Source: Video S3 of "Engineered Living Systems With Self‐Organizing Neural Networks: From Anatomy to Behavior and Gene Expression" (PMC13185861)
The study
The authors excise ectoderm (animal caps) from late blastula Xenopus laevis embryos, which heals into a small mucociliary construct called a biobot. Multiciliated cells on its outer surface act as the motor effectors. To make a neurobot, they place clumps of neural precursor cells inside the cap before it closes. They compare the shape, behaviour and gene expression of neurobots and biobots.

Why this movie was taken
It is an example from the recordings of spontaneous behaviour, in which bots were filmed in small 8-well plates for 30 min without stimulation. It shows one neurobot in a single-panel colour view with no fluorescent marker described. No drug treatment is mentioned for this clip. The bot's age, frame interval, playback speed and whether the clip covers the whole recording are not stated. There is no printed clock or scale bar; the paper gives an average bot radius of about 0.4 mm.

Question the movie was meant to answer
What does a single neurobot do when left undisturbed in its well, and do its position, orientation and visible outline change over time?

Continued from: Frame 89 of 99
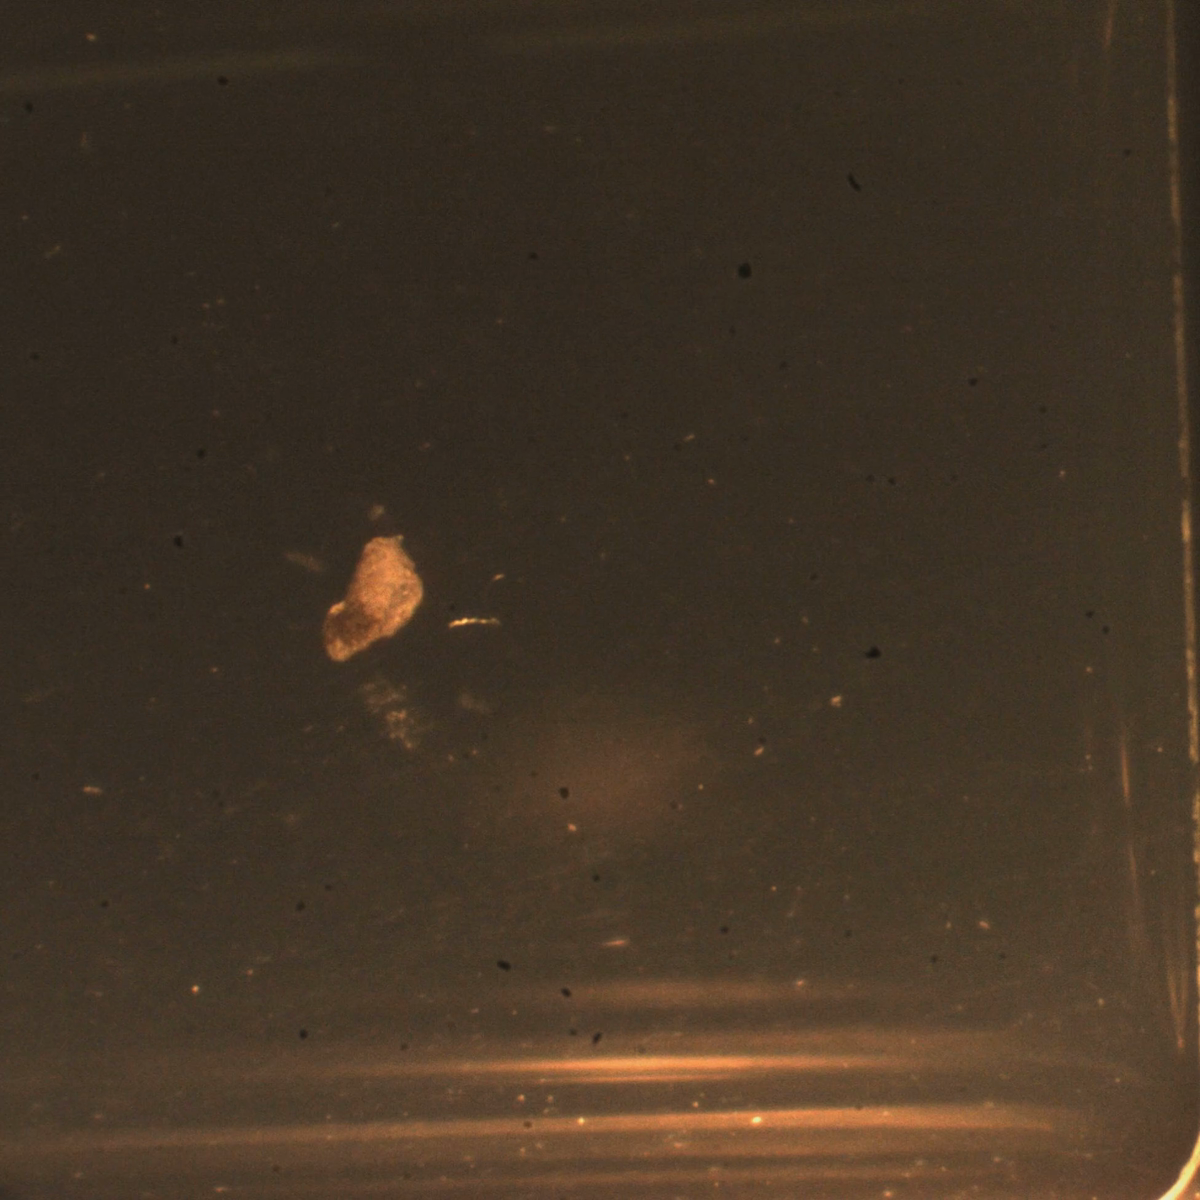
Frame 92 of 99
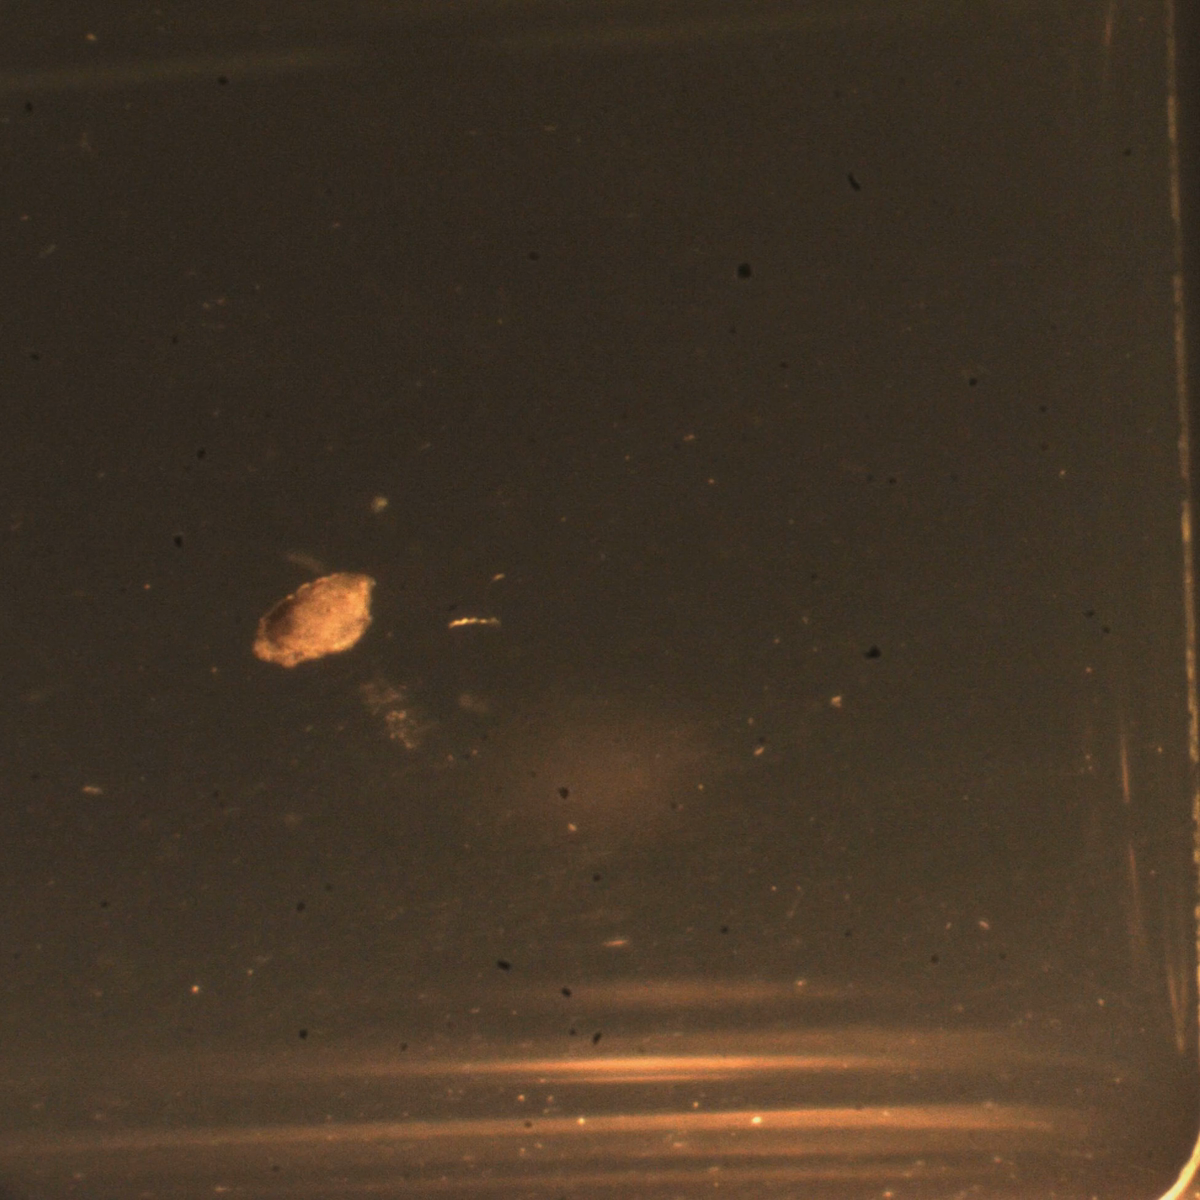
The neurobot keeps turning in the first turn's sense, but it is losing forward speed, so its cilia now yield more rotation per distance travelled. The long axis swings about 30 degrees, roughly half of it by frame 90, while the body advances about half its length knob-first. The first step covers nearly a quarter of a body length, but the next two only about half that each. Uneven sampling could explain one short step but less easily two, so a modest slowdown is likely. Travel still points inward of the knob.

The inner dent fills by frame 92, leaving a broader, lemon-like outline, and the dark patch shifts toward the inner flank. Because the turn continues, a visible dent is not needed for this torque; a roll changing the exposed face fits best, with slight bending possible.

The loose particle behind the bot creeps away from it, as backward ciliary flow would cause, but the movement is too small to be sure.

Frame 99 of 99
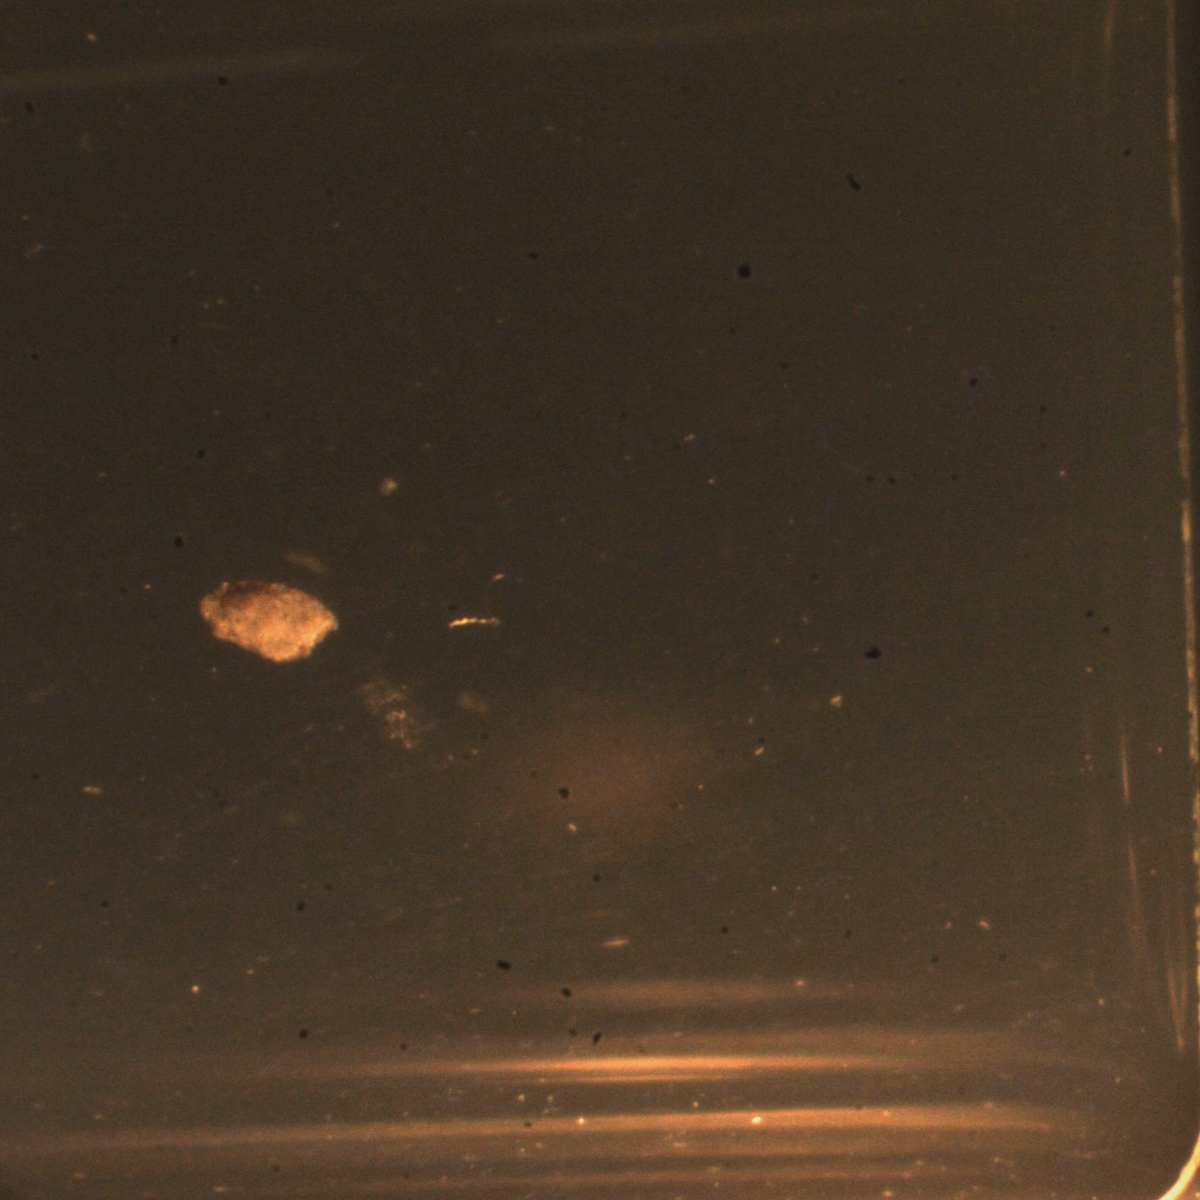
The neurobot ends the clip in another near-pivot: its cilia still exert torque but give little forward thrust. Over seven steps it advances only about a third of a body length, too slowly for uneven sampling to explain, while its long axis swings steadily by about 40 degrees in the first turn's sense. The slowdown at frame 92 was therefore real. Unlike the slow phases around frames 34 and 67, this one shows no torque reversal before the clip ends, so slowing and reversal need not coincide.

The dark patch settles along the inner flank near the knob and the rear grows more angular, again suggesting a roll or pitch, with slight bending possible. The loose particle behind now moves almost straight away from the bot, about 0.15 body length and roughly three times faster than it crept before the bot arrived, while nearby specks stay put. That change of speed and course after the bot's passage strengthens the case for flow driven by its cilia, though a local current could do the same.

Undisturbed, this bot alternated runs, curves and pivots. Body-fixed ciliary forces on a rolling, asymmetric body could produce this; neural influence remains untested.

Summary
The neurobot is a closed piece of frog ectoderm around implanted neural precursors. Its surface multiciliated cells probably supply both thrust and torque, although no cilia are resolved here; in related non-neural bots, those too young to have multiciliated cells do not move [PMC12015265]. Knob-first, it swam in a tightening curve (frames 1–29), slowed by frame 34, then pivoted and made a near U-turn in the opposite sense (34–42). It ran away from the side wall (42–50) and turned back in its first sense (51–67), travelling little after frame 57. The turn then reversed almost in place (67–73). A second run, the fastest, followed (73–85). Near its end the turn reversed again (from 83), and the bot slowed into a near-pivot (89–99).

Reversals around frames 33 and 67 came with slow travel, but those around 51 and 83 came while the bot was moving well, and the last slow phase had none. Changing dents and dark-patch positions suggest that an asymmetric body rolls, carrying its ciliary forces round. If so, steady beating could produce varied paths. Altered beating, slight bending and floor drag remain possible, and neural influence is untested.

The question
Clearly for position and orientation, partly for outline. Left undisturbed, this neurobot swims, curves, pivots and runs again. Frames 1, 11, 34, 73 and 99 place it over about half the visible well's width, and frames 34–42 and 73–85 show the largest reorientations. Most specks stay fixed and loose particles move far less than the bot, so drift does not explain its travel.

Its projected outline also changes, from ovoid (frame 1) to comma-shaped (25, 34), cornered (73) and lemon-like (92, 99), while its length varies little. One view cannot separate a rolling stiff body from deformation. Without a frame interval, and with uneven frame spacing, real speeds are unknown. Without a biobot comparison, neural effects cannot be judged: non-neural ectodermal bots also rotate, and can arc when vibrated [PMC12015265].

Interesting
1. The dent often faces the inside of the turn (frames 25, 37–39, 54, 73–77, 86–89) and changes flank around reversals (34, 85). A body-fixed ciliary torque carried round by rolling would do this, but so would bending toward the turn. The bot also turns with no clear dent (47, 92–99). Moderately sure of the association, less of the cause. Two-angle imaging with surface landmarks, plus mapping of cilia and their flow, would test it.

2. The bot nearly stops travelling yet keeps rotating (57–73, 93–99), and recovers after frame 73. Thrust and torque can therefore uncouple. Its outline does not shorten in these phases, which makes a strong tilt of the long axis unlikely; floor or edge effects or local ciliary changes are unclear. Non-neural secretory cells in frog skin release serotonin that modulates ciliary beating [PMC7616087], so a change in beating would not by itself show neural control. Sure of the event, unsure of the cause. High-speed side-view imaging of cilia, with neural activity recorded or silenced and biobots as controls, could distinguish these.

3. Two loose particles move over the clip. One far from the bot drifts nearly a body length in a fairly steady direction (frames 1, 34, 60, 99), suggesting a slow background current or bot-driven circulation. The nearer one creeps until the bot passes it (85–89), then changes course and moves away from the bot about three times faster (92–99), as ciliary outflow would cause. Low to moderate confidence in the source. Tracer beads in wells with and without a bot would tell.

